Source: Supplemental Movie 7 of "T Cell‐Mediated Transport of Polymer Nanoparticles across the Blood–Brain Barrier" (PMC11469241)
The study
The authors couple 200 nm PEG-coated fluorescent polystyrene nanoparticles to the surface of activated mouse CD4+ effector/memory T cells and test how such cells behave at models of the blood–brain barrier.

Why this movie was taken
It appears to belong to the live imaging of single T cells on a monolayer of primary mouse brain microvascular endothelial cells, stimulated with TNF-α, under flow. Both cell types are seen in transmitted light (grey; the paper says differential interference contrast). Nanoparticles, if present, would be green by epifluorescence; no green is evident in the first and last frames, so it is unsure whether the T cell is nanoparticle-modified or an unmodified control. In this assay, wall shear is 0.2 dyne/cm² during a 5 min accumulation period, then 1.5 dyne/cm². White arrow: flow direction (leftward). Yellow arrow: presumably the T cell to follow. One frame about every 10 s; printed clock 00:00 to 25:10 (min:sec). Scale bar 30 µm.

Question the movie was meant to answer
What does an individual T cell do on the endothelial monolayer under flow over the recording?

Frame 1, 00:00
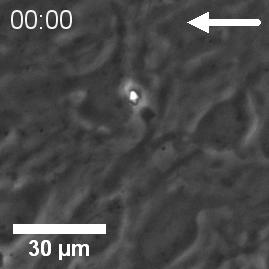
The primary brain endothelial cells form a confluent sheet that models the vessel wall at the blood–brain barrier. Their thin, overlapping bodies lie edge to edge without an obvious large gap, although transmitted light cannot show whether the tight junctions are sealed. In other work, TNF-α makes such cells raise ICAM-1 and VCAM-1 on their luminal surface. Activated CD4+ T cells passing in the stream bind these through the integrins LFA-1 and VLA-4, and chemokine-type signals strengthen the grip. An arrested T cell then polarises, crawls, often against the flow, and probes for a place to cross between or through endothelial cells. The experiment asks how far along this sequence one T cell gets while shear pulls on it, and in the wider study whether surface-coupled nanoparticles interfere.

At the start, no T cell can be confidently identified on the monolayer: no yellow arrow marks one, and no polarised cell is evident. The small refractile body, with a core only about 3 µm wide, is too ambiguous to call; it could be a dying cell, debris or part of a rounded T cell. Most likely the endothelium is still awaiting the tracked cell, probably during low-shear accumulation, though one frame cannot establish the flow rate.

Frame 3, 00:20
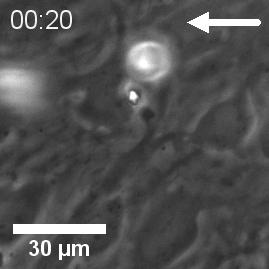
T cells have now reached the endothelium, and one appears to have been caught at its surface. This cell was absent ten seconds earlier, yet it is now a sharply rimmed sphere about 12 µm across, close to the plane of the monolayer and not smeared along the flow, so it was stationary or moving slowly during the exposure. Downstream, a second rounded cell is blurred, probably because it is still drifting above the endothelium. A single frame cannot separate firm arrest from slow rolling or a brief tether. If the cell is held, VLA-4 on VCAM-1 and LFA-1 on ICAM-1 are the likely bonds.

Its round outline, with no leading edge or trailing uropod, shows that it has not polarised or spread. Suspended cells in the stream suit the accumulation phase, though the shear cannot be read directly. The small refractile body stayed put as a separate object, so it is not this newly arrived cell.

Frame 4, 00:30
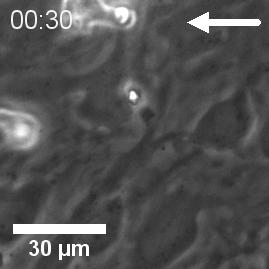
The T cell beside the small refractile body did not hold on: the endothelium where it sat is bare again, so the apparent capture in the last note was at most a brief tether or slow passage, not firm arrest. Any bonds it had made, probably few and short-lived integrin–ligand contacts, failed within ten seconds. Two other bright T-cell bodies, or small clusters, now lie at the margins of the field. Neither can be matched to the earlier cells, because at 0.2 dyne/cm² a freely drifting cell should cross this roughly 85 µm of monolayer in about a second, so they may be newcomers.

Both look drawn out along the flow, the upper one over more than 20 µm. Movement during exposure or touching cells would explain this as well as polarisation, so I would not read it as crawling. The endothelial outlines and the refractile body are unchanged, so this brief contact left no visible change in the monolayer.

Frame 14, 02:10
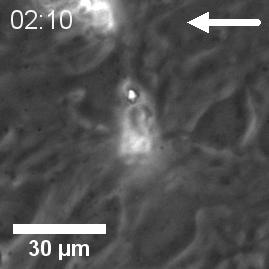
T cells keep sampling the endothelium in brief encounters, and the open monolayer has not yet visibly retained one. The cell at the downstream edge was gone within ten seconds. Others appeared as compact spheres at 01:00, 01:30 and 02:00, each absent again ten seconds later, while blurred bodies passed above the focal plane. Such short visits suggest too few integrin bonds to hold a cell, or no bonding at all.

The group at the upper margin behaves differently. It kept nearly the same form from 00:30 to 00:50, so my motion-smear explanation for its length now looks unlikely. Bright bodies remain there at 02:10 after rearranging into several rounded shapes, probably T cells touching or catching one another, though some may have been exchanged.

A new body about 15–20 µm long now lies beside the refractile body. Being blurred and elongated across the flow, it is more likely a cell or small clump above the surface than a polarised crawler. The endothelial outlines are otherwise unchanged.

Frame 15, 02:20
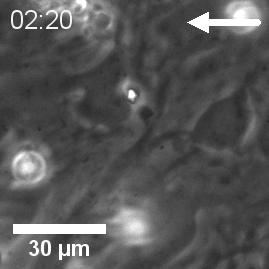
The T cells are still turning over rather than settling. The elongated body beside the refractile body has gone within ten seconds, which fits a loose cell or clump carried past and not a polarised crawler. Three rounded T cells have taken its place elsewhere. The most downstream is a sharply rimmed sphere about 11 µm across, so it was slow or briefly tethered during the exposure. The one lower in the field is blurred and smeared along the flow, as a cell still drifting above the endothelium would be. None has spread or formed a leading edge, so there is no sign yet of the integrin-supported arrest that precedes crawling.

The persistent group at the upper margin now shows ring-like compartments of only about 3–6 µm. These are too small for whole T cells, so my earlier reading of touching T cells is doubtful; a vacuolated or blebbing cell fixed to the monolayer, sometimes overlain by passing cells, is as likely.

The departed body uncovers a dark round spot about 4 µm wide next to the refractile body. The endothelium already carried it at 00:00, before any T cell arrived, so it is neither a crossing site nor a mark left by this cell; it may be a vacuole or a surface dip in an endothelial cell.

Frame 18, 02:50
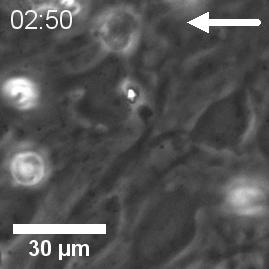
One T cell has now arrested on the TNF-α-stimulated endothelium. The sharply rimmed sphere near the downstream edge held its place from 02:20 to 02:50 within about a micrometre, so "slow or briefly tethered" was too cautious. Enough bonds, probably LFA-1 on ICAM-1 and VLA-4 on VCAM-1, now resist the flow, but the cell remains round and has not visibly polarised. Other T cells still pass: the blurred one lower in the field was gone by 02:30, and two newcomers appear only at 02:50.

At the upper margin, a low-contrast, ring-like body has emerged from the group over successive frames. It is now about 14 µm across, its centre displaced roughly 6–7 µm, partly against the flow. Drift cannot explain upstream movement, and about 13 µm/min is only slightly above the 3–10 µm/min reported for T cells crawling on brain endothelium (PMC11999694), so my fixed, vacuolated-cell reading is weakened. A swelling bleb remains possible.

The dark spot beside the refractile body persists unchanged, as a stable endothelial feature would.

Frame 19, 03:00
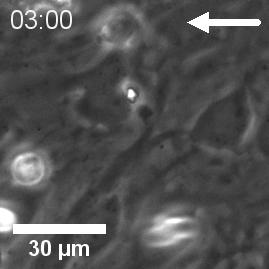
The arrested T cell stays held while its neighbours keep washing past, so adhesion on this endothelium remains selective. The sphere near the downstream edge has now kept its place for 40 s, staying within about 1.5 µm. It is still round, so its bonds resist the flow, but it has not visibly spread or formed a leading edge. Both newcomers from 02:50 have left bare monolayer. A different-looking body lower down has its rims drawn into parallel streaks, as a T cell moving during the exposure would; I would not link it to the earlier upstream cell, since that would need about 10 µm of sideways travel.

The ring-like body near the upper margin has stopped advancing but is changing shape: its lower edge has drawn in by 1–2 µm, with bright knobs there, while its upper outline has broadened. This could be an adherent T cell remodelling its actin cortex as it spreads, but a blebbing cell would also fit. One pause does not settle whether it crawls.

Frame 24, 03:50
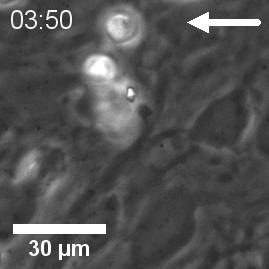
The arrested T cell near the downstream edge has gone from holding on to spreading and polarising. It lost its sharp round rim by 03:10, and its refractile body then narrowed toward the downstream side while a thin, dark, faintly edged area about 8–10 µm across opened on the side facing the flow. This is probably a lamellipod, driven by actin polymerisation behind integrin contacts, with the thicker body trailing. Slipping partly beneath an endothelial cell would also darken it, but nothing yet shows crossing. The cell has barely moved, so crawling has not clearly begun.

The ring-like cell upstream did the reverse, gathering over 50 s into a bright, rounded body without shifting much. That whole-cell contraction makes an adherent T cell that has withdrawn its spread edge more likely than a bleb, and it gives no further support for crawling.

A compact cell and a larger blurred body beside the refractile body appear only at 03:50; they are probably newcomers, with the blurred one above the endothelium, and their adhesion cannot be judged.

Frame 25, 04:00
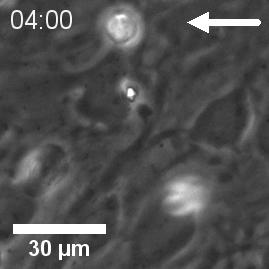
Adhesion on this endothelium remains selective: two T cells are held while the loosely associated ones are swept off. The compact cell and the large blurred body near the refractile body both left within ten seconds. The endothelial edges beneath look intact, so these visits were at most brief tethers and left no visible gap. A new body lower in the field is drawn into streaks along the flow, as a T cell still drifting during the exposure would be.

The spread cell near the downstream edge keeps its refractile body on the downstream side and its thin, dark area facing the flow. That asymmetry has now lasted through another frame without clear displacement, which supports polarisation, probably with actin-driven protrusion over integrin contacts, but not yet crawling or crossing.

The rounded upstream cell has shifted by less than a micrometre. Its bright interior has rearranged inside a steady outline about 10 µm across, which fits an anchored cell, though focus or internal movement could cause this.

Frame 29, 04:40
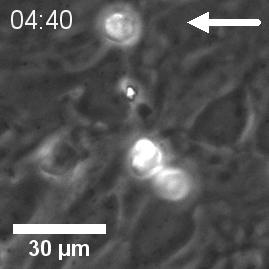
The arrested T cell near the downstream edge is now flattening further and may be starting to move against the flow. Its thick refractile body dimmed by 04:10, and by 04:20 a bright, incomplete rim enclosed the enlarging dark area. That area's centre has since shifted about 3 µm upstream, and the bright downstream side has drawn in after it. Actin-driven spreading at the front with contraction behind, over turning-over integrin bonds, would produce this, so it is the first modest sign of crawling. Spreading alone could shift the outline too. A largely dark cell also fits early passage beneath an endothelial cell, but the remaining bright rim and lack of a visible gap leave crossing unproven.

The rounded upstream cell stays anchored, within about a micrometre, without spreading again. Other T cells still pass within single frames, and the two touching spheres at mid-field appear only at 04:40, so their adhesion cannot be judged.

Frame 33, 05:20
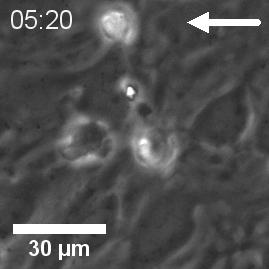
Crawling is now clear in the first arrested T cell. Its dark, flattened body has moved about 10 µm in 40 s, obliquely but mainly against the flow, and the trailing side has left its old position, so spreading alone no longer explains the shift. Actin-driven protrusion at the front, integrin release and contraction behind would fit. A bright rim still surrounds it, and nothing shows crossing.

A second T cell has gone through capture and spreading much faster. Of the two touching spheres, one was gone by 04:50 while the other held within about a micrometre, began widening toward the flow by 05:00, and by 05:20 had opened a dark area there behind a bright downstream crescent. It has probably polarised.

The upper cell slipped only 1–2 µm downstream and became less round. No drifting T cells appear after 04:50, which would fit the switch to 1.5 dyne/cm² if the clock began with accumulation; if so, all three attached cells have withstood it so far.

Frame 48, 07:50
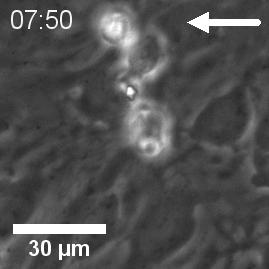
The first T cell is now crawling persistently: after barely moving until 06:10, it pushed a dark lobe sideways and followed it. By 07:50 it had travelled roughly 35 µm, across the flow and partly against it. At up to about 20 µm/min, this is active movement, faster than the 3–10 µm/min usual on brain endothelium (PMC11999694). Its outline swept across the refractile body without displacing it, so that body is probably fixed to or within the endothelium. The bright upstream rim and continued travel suggest that it is still on top.

The second T cell's early polarisation proved reversible: it rounded up by 06:10, then extended a dark front by 07:00 and stretched to about 20 µm by 07:20. A small ring-like knob now trails it, probably a uropod, as it advances over the stable dark spot. The upper cell stays anchored, and the first cell now appears to touch it.

At the upstream field edge, another T cell has probably begun to cross. A round, dark knob about 5 µm wide appears there at 05:50, without a bright rim, and a bright rounded body comes into view beside it by 06:20. The bright part fades by 07:20, and a broader dark body with an irregular border replaces it, as expected when a cell passes from above the endothelium (phase-bright) to below it (phase-dark; PMC11999694). Much of this lies outside the field, so two different cells cannot be excluded.

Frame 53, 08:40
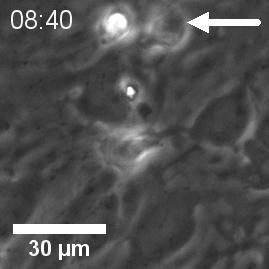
The second T cell abandons one direction and begins spreading in another, while staying attached. It first drew in the extension beside the refractile body, rounding to about 11 µm by 08:10. That uncovered the dark spot unchanged, again favouring a stable endothelial feature. Because the cell withdrew toward its ring-like knob, my reading of the knob as a uropod trailing an advance was wrong. From 08:20 its compact, curled rim opened, and within 20 s a thin sheet reached roughly 10 µm downstream. The upstream edge largely held, so this is more likely spreading by actin assembly, perhaps aided by shear, than passive sliding. Its bright ridge remains, and reduced contrast alone does not establish crossing.

The first T cell kept crawling, about 11 µm obliquely against the flow in 50 s, pulling its rear from the refractile body and separating from the upper cell. Their contact was therefore transient and did not arrest it. The upper cell stays rounded and anchored.

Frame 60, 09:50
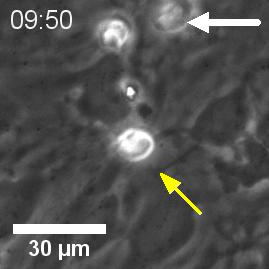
The second T cell, now marked by the yellow arrow, has aborted its downstream spread and gathered itself into a ball without letting go. It stayed flattened, about 18 µm across, until 09:00, then contracted quickly to an oval by 09:20 and a bright, round body of about 11 µm by 09:40. Its upstream edge largely held while the downstream sheet drew in some 6–7 µm against the flow, so this is active withdrawal, probably actomyosin contraction with loss of peripheral integrin contacts. The bare endothelium left behind shows no obvious gap, and the intact rim and bright body suggest it is still on the surface. The thin phase was therefore probably reversible spreading or probing, not completed crossing.

The first T cell crept about 5 µm across the flow and became more compact near the field edge. The upper cell, long anchored, shifted 3–4 µm across the flow, mostly after 09:00, as its interior reorganised. Shear alone would not push it that way, so it may be starting to move.

The dark body at the upstream edge keeps working its way into the field. Its lobes form and withdraw within tens of seconds while bright, ragged endothelial borders shift around them. It has no bright rim of its own, which fits a T cell migrating beneath the endothelium better than one crawling on top.

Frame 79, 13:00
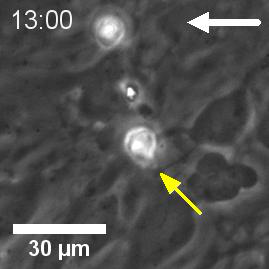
The tracked T cell holds its place and has probably begun to push a part of itself beneath the endothelium. From 10:20 it sends a short point against the flow and draws it back by about 12:00, while its bright body shifts only 1–2 µm over the last two minutes. Meanwhile, from about 11:00, a dark lobe roughly 6 µm across appears on its downstream side, where the endothelium was evenly grey at 10:00. Lacking any bright rim, the lobe fits a subendothelial protrusion from a cell whose bulk is still above the monolayer; a local endothelial change is the alternative. Other studies describe T cells probing in this way, staying nearly stationary while sending protrusions into the brain endothelium (PMC11999694).

The dark, lobed body that came in at the upstream edge lies wholly in view by 12:00, about 22 by 16 µm at 13:00. It keeps extending and retracting lobes while shifting several micrometres downstream. It is probably a T cell that has crossed and now migrates flattened beneath the endothelium. A changing gap in the monolayer is less likely, because the whole body moves.

The first T cell moved out of the field by about 11:20. The upper cell elongated and put out narrow dark processes toward the refractile body, then withdrew them and rounded again within about 2 µm, so it was probing rather than starting to move away.

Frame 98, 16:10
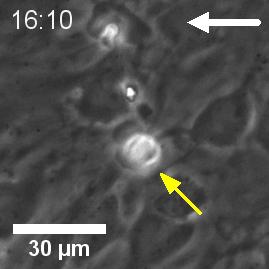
The tracked T cell keeps its bulk on the surface while its protrusion beneath the endothelium changes direction. After drawing in a short spike, it sharpened the dark downstream lobe by 15:10, then swung it toward the refractile body, so that by 15:40 the dark area lay on the cell's lateral side. A bright endothelial border arched up along the lobe's outer edge in step with this. The bright body, about 12 µm across, moved only about 2 µm, away from the lobe. A dark, rimless part that stays joined to a bright cell and bends the endothelial border is most likely a subendothelial protrusion: partial crossing, far from complete. A thin lamellipod above the sheet is less likely.

The upper T cell, long anchored, gives stronger evidence of crossing. A dark margin appeared around it by about 14:40 and widened, fastest after 15:50, to nearly 20 µm, as its bright core shrank to about 6 µm by 16:10. That suggests actin-driven passage through the monolayer, still incomplete.

The dark, lobed body stretched, then moved about 15 µm downstream and across the flow. From 14:40 it faded front first while its outline persisted, as a T cell would when sliding from under a thin endothelial margin to beneath a thicker part of the sheet.

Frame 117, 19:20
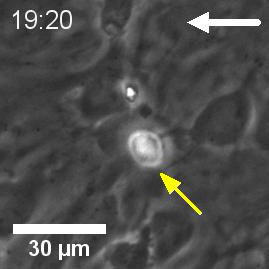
The upper T cell has nearly finished crossing. Its refractile body shrank and dimmed steadily until 18:20, and by 19:20 only a grey knob about 4 µm wide remains at one end of a dark, narrow body reaching out of the field. Loss of the bright part while the dark part extends across the flow fits the rear being pulled through the endothelium by actomyosin contraction, more convincingly than spreading on top.

The tracked T cell did not follow, but it goes on probing. Its lateral dark lobe faded around 17:00, and a new one opened on the downstream side by 17:40, widening to about 7–9 µm by 19:20. The bright body stayed round to slightly oval, about 11–12 µm, within about 2 µm. Withdrawal at one place followed by extension at another suggests repeated partial crossing by protrusions, probably actin-driven, while integrin bonds keep the bulk anchored on the luminal side.

The dark, lobed body moved on, slowly at first, then faster after 17:40, squeezing into a narrow strip and ending roughly 25 µm away, across the flow and downstream. The monolayer regained its texture behind it, which suits a T cell beneath the endothelium, although endothelial edge movement contributes to the changing outlines.

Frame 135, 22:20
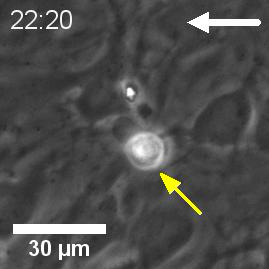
The tracked T cell remains anchored and keeps testing the endothelium, but still shows no completed crossing. From 19:30 its bright body became oval and rearranged its interior while the dark downstream lobe stayed extended until about 20:50. The lobe then drew in as the body rounded by 21:20. A second, smaller lobe, about 5–6 µm across, opened at once on the lateral side toward the refractile body, under an arched bright endothelial border. From 21:40 to 22:10 the cell also opened a dark area facing the flow, widening to about 15 µm, and was a sphere of about 12 µm again by 22:20. Protrusions thus alternated between sites, probably actin-driven and reversed by actomyosin contraction, with enough integrin bonds kept to hold its place. The rimless lobes probably lie beneath the endothelium; the brief flow-facing spread could be above it.

The upper T cell completed its crossing: its last grey knob disappeared by about 20:00, leaving a wholly dark body that left the field between 20:50 and about 21:50. The lower dark body had almost slipped away by 21:20. The endothelium behind both regained its texture without an obvious gap, further supporting migration beneath it, although displacement alone cannot prove that.

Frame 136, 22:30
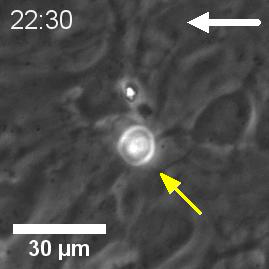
The tracked T cell has withdrawn a probe and shifted its foothold without letting go: its body moved about 3 µm in ten seconds, mainly downstream and partly across the flow, after minutes of near-standstill. The thin fringe on its upstream side disappeared in the same step, so upstream integrin contacts probably gave way. Shear could then have pushed the cell downstream, but the sideways part suggests that it was also pulled toward the dark lobe on that side as the lobe shortened.

That lobe is gone too, and ordinary endothelial texture shows where it had extended beyond the cell's new edge. Losing the lobe in the same ten seconds as the body moved links the two, so the lobe was almost certainly part of the T cell. The cell is now a sharply rimmed, slightly oval body about 11 by 13 µm, and the uncovered endothelium shows no obvious gap. This fits a protrusion pulled back from beneath the endothelium by a cell whose bulk never left the luminal side.

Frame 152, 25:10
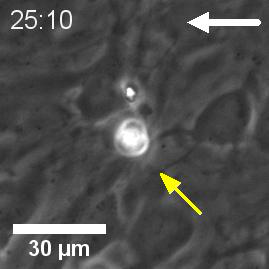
The tracked T cell ends the recording still held on the endothelium, alternately relaxing and tightening its body without completing a crossing. By 23:00 its bright interior had dimmed and its rim had become broader and slightly angular, as if the cell had flattened a little. It brightened again from 24:20, and by 25:10 it was a compact pear about 11 by 13 µm, probably drawn in by actomyosin contraction. Meanwhile it crept about 3 µm, mainly across the flow toward the refractile body. Shear alone would not push it that way, so it probably remade its integrin contacts as it moved. A faint dark patch on its downstream side around 24:00 may be another short probe, but it is much weaker than the earlier lobes.

The full rim, bright body and gap-free endothelium nearby show that its bulk is still luminal after about 20 min of arrest, polarisation, probing and probably repeated partial crossing. Its neighbour crossed, and another T cell probably did so at the field edge, so this monolayer is permissive. Without a nanoparticle signal, the failure to cross cannot be attributed to particle loading.

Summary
TNF-α-stimulated brain endothelium captures passing T cells through adhesion bonds, probably LFA-1–ICAM-1 and VLA-4–VCAM-1. Actin-driven protrusion and actomyosin contraction then let a held cell spread, crawl, probe or cross. Until 04:40 most T cells touched the monolayer only briefly or drifted past. Three attached in view and behaved differently. The first arrested by 02:50, polarised by 03:50, and crawled partly against the flow until it left the field by about 11:20. The upper cell stayed anchored for over ten minutes, spread a dark margin from about 14:40, and lost its last refractile part by 20:00, so it very probably crossed. The tracked cell arrived at 04:40, spread and rounded repeatedly, then from about 11:00 to 22:20 extended and withdrew dark lobes, probably beneath the endothelium, while its bright body stayed put. At the upstream field edge, a fourth T cell probably crossed between about 05:50 and 07:30; a dark, lobed body then migrated through the field from there until about 21:20. No obvious gap remained where cells had been.

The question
The tracked T cell arrests, polarises, probes and probably crosses in part several times, but does not complete crossing. It is absent at 04:30, spread with a dark front facing the flow at 05:20, compact with a dark, rimless lobe at its downstream side from about 11:00, and still bright and fully rimmed at 25:10, less than about 10 µm from its 05:20 position. In the terms used for this assay elsewhere, this is probing, probably with uncompleted transmigration (PMC11999694). The movie therefore answers largely: firm adhesion, reversible shape change and a luminal bulk are clear; the position of the lobes beneath the endothelium is inferred from their loss of brightness and rim. The shear step is not visible, although drifting cells disappear after 04:50. No T cell here shows nanoparticles, whereas companion recordings show them brightly, so this is probably an unmodified control; one cell says nothing about their effect.

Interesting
1. The tracked T cell extends dark lobes at changing sites for over ten minutes (11:00, 15:40, 17:40, 21:20) and withdraws each without releasing. It may be failing to find a permissive site or signal. The cycles are clear, their cause is not. A companion recording of a nanoparticle-carrying T cell shows similar dark extensions around a bright, stationary body, so probing need not depend on particles. Image F-actin and T-cell calcium in confocal stacks while blocking ICAM-1 or chemokine signalling.

2. The upper T cell waited over ten minutes, then crossed over about five (14:40–20:00), near a neighbour that did not. Crossing may depend on a slow T-cell decision or a local endothelial change. The delay is well supported, and so is crossing. Label junctions and T-cell membranes, and compare waiting times.

3. The dark, lobed body appeared where a bright T cell faded, changed shape and travelled tens of micrometres, and endothelial texture returned behind it. This suggests T-cell migration between endothelium and substrate, with the sheet staying continuous. I am fairly confident; endothelial edge movement contributes. Test it with differently labelled T cells and endothelium in three dimensions, plus a permeability tracer to detect leaks.

